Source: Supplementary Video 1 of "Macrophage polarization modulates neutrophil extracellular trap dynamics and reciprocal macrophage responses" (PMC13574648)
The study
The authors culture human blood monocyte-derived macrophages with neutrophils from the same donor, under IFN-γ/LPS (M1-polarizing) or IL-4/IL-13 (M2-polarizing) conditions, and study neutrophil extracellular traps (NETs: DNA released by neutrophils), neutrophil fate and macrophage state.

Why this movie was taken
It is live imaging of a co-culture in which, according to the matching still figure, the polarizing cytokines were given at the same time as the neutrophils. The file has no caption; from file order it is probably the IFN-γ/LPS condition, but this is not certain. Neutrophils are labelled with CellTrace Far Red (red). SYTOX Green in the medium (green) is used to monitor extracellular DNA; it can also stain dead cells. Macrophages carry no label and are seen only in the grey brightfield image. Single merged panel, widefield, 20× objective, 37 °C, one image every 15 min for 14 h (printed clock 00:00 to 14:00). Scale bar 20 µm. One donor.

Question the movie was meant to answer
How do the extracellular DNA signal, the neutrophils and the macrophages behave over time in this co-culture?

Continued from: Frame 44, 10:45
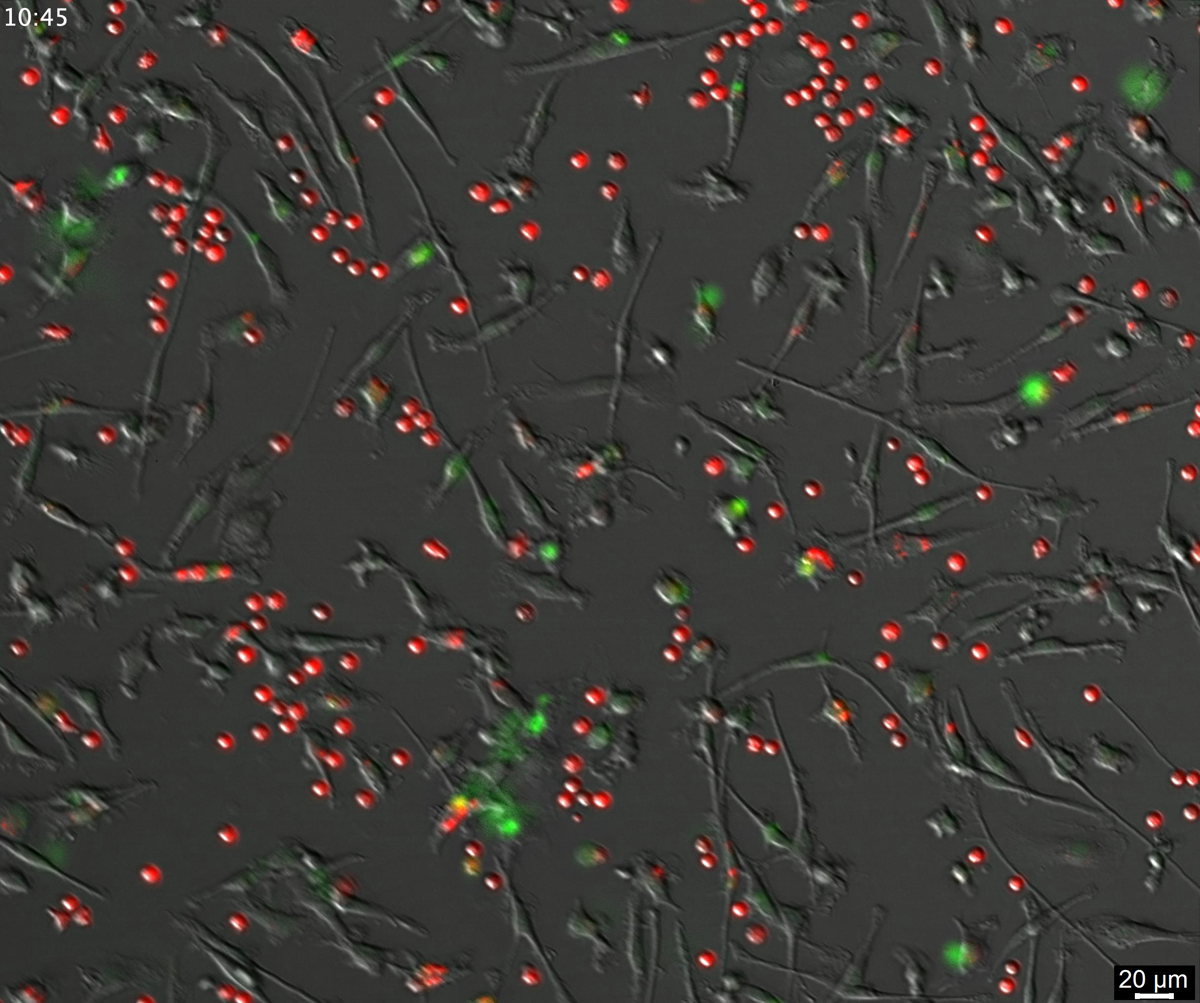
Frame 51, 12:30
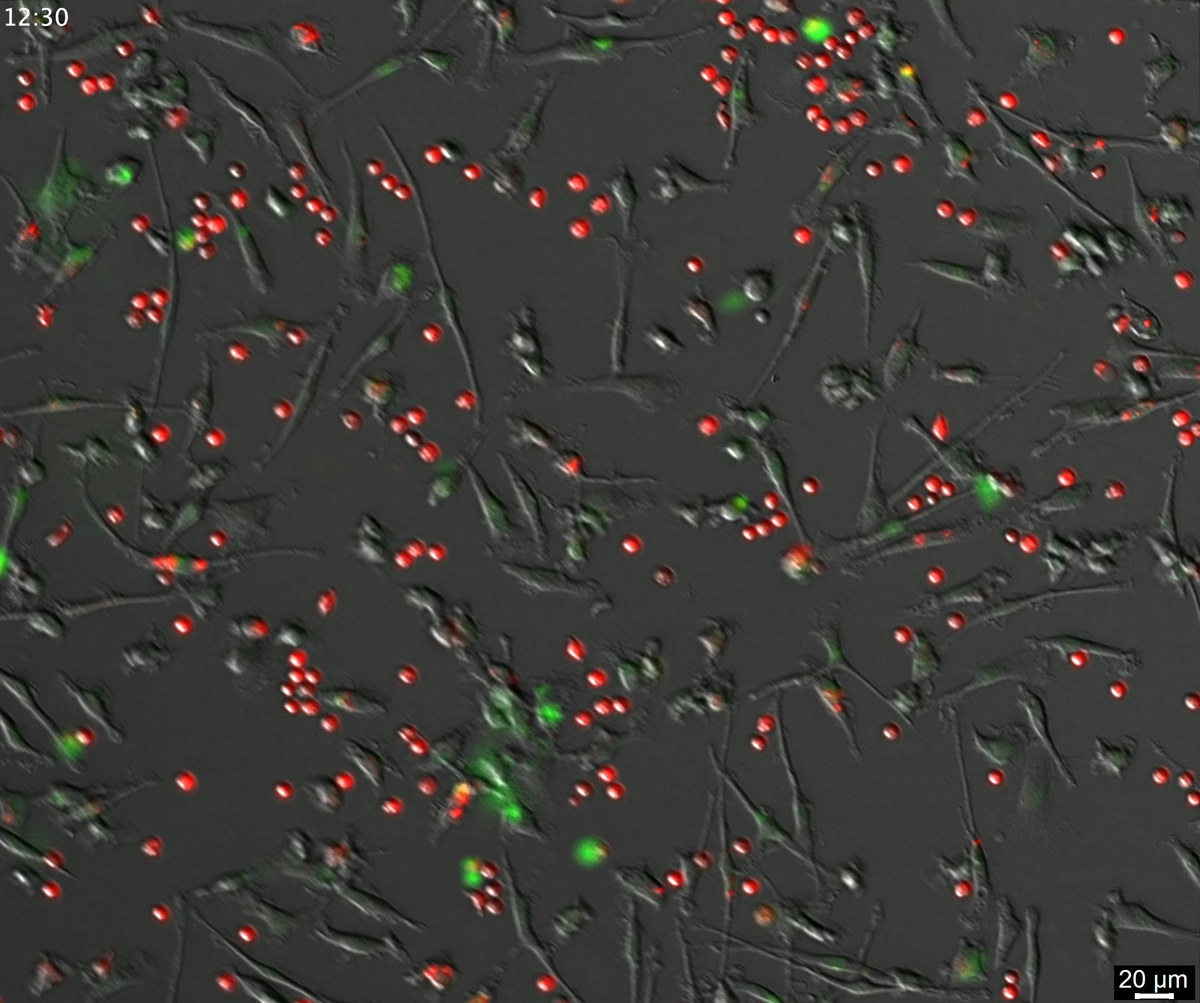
Two neutrophils probably deteriorate almost in place, the clearest local change from CellTrace to SYTOX so far. Below the largest DNA patch, a small body with both labels becomes mainly SYTOX-positive and broader by 12:00. Close by, a dim body with both labels brightens from 11:30 and swells to nearly twice the width of an intact neutrophil, keeping CellTrace at one edge. Slow leakage with chromatin loosening fits, by NETosis or secondary necrosis; a change in focus could add brightness. Neither spreads into a web, and these deaths come when SYTOX is scarce: its area at 11:15-11:30 is only about a quarter of that at 02:15-02:30.

A drifting corpse reaches a macrophage by 11:30 and stays there as an irregular patch, while a bright body among another group of neutrophils has no clear precursor. The drawn-out CellTrace clump with its SYTOX spot keeps its macrophage position, strengthening the case for uptake without proving it.

Many macrophages shorten into compact, granular forms, possibly from feeding, stress or polarization, while others remain spindle-shaped, and wider cell-free gaps open between them. The largest patch stays patchy and near its reduced 10:45 size, so its loss has paused, and most neutrophils still exclude SYTOX.

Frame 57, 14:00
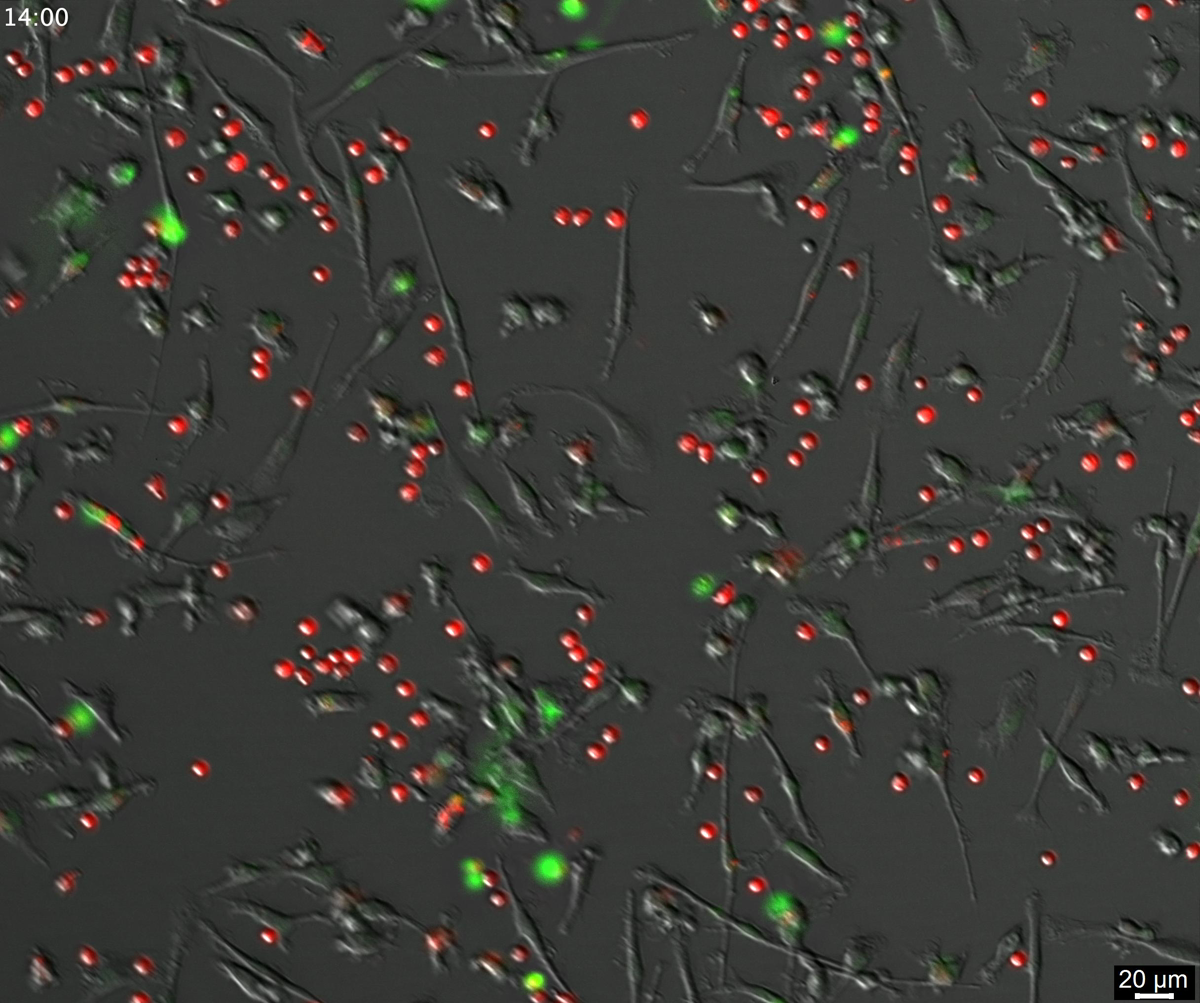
The macrophages are still gathering dead material at the end, and one gives the strongest case for uptake. The elongated macrophage that drew out its CellTrace clump by 10:30 still holds those bodies with the old SYTOX spot between them. A second SYTOX-positive body drifts to its tip by 13:15 and stays. The clump moves toward it, and by 14:00 both signals share one smooth spindle along the cell. Engulfment of a corpse fits, but widefield cannot exclude one stretched over the surface.

Beside another long process, a small double-labelled body brightens almost in place from 12:30, then lies on the process as a larger teardrop by 14:00, probably a neutrophil leaking and loosening its chromatin. The swollen one noted at 12:30 shifts but stays compact, so it is only loosely attached and formed no web.

These and newly arrived bodies bring the SYTOX area back to about its starting level, still well under half its early maximum. The largest patch persists. CellTrace-labelled neutrophils have fallen by about a third since 00:00; most that remain are round and SYTOX-negative. Prolonged survival would fit these, but not the missing ones. Macrophages are fewer in spread form, and gaps cover about a quarter of the field.

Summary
Macrophages adhere and clear dead cells, while neutrophils are short-lived and can die intact, leak or release chromatin. At 00:00, about 300 CellTrace-labelled neutrophils mostly excluded SYTOX and about a dozen sites stained, including one large DNA-like patch. SYTOX-positive area then built up to about 2.5 times its starting value by 02:15-02:30, as scattered neutrophils died, corpses drifted in and some DNA loosened into strands and ragged patches. No synchronous NET wave occurred. From 02:45 the area fell steadily, to about a quarter of its maximum at 11:15-11:30, while macrophages held corpses that stretched, shrank and dimmed. The large patch barely changed until 08:15, then lost over 40% of its area by 09:45, after a macrophage reached it, and persisted. CellTrace-labelled bodies came to lie within macrophage outlines (from 03:30, clearest from 07:00). Late local deaths and arrivals returned SYTOX area to its starting level by 14:00. Labelled neutrophils fell by about a third, and many macrophages became compact and granular.

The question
Partly answered. Extracellular DNA stayed local, rose early and then declined. Neutrophil death was scattered; most remaining neutrophils excluded SYTOX at 14:00, as early apoptotic cells would too. Macrophages captured and reshaped corpses (06:30, 10:15-10:45, 14:00), so clearance is the likeliest reason for the decline, though drift, dilution and focus contribute. The movie does not separate NETosis from leaky necrosis, or corpses inside macrophages from those on top. The paper's other movie, whose condition is also unlabelled here, shows the same early SYTOX rise and later fall, about a third fewer labelled neutrophils and the same macrophage compaction. So none of these identifies the cytokine condition or M1/M2 state.

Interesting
First, macrophages gradually gain a faint, diffuse SYTOX signal, four to five times higher over background at 14:00 than at 00:00, mostly by 09:00. This could be ingested DNA, adherent chromatin or slight membrane leakage. In another system, synovial macrophages took up SYTOX-labelled NETs, shown by digesting outside DNA first (PMC7977263). The same DNase step with confocal imaging would test it here.

Second, neutrophils may be taken up quietly. Labelled cells decline without a matching rise in SYTOX, and one SYTOX-negative clump stayed together from 03:15 to 11:15, inside a clear macrophage outline from 07:00. Drift and dye loss could also lower the count. I am fairly sure of the decline, less sure of its cause. Annexin V, a pH-sensitive neutrophil dye and efferocytosis inhibitors would test it.

Third, macrophages become compact unevenly, while neighbours stay spindle-shaped, and large cell-free gaps grow from about a tenth to over a quarter of the field. Feeding load, stress, detachment or polarization could explain this. Tracking single macrophages with caspase and polarization reporters, with and without neutrophils, would help.

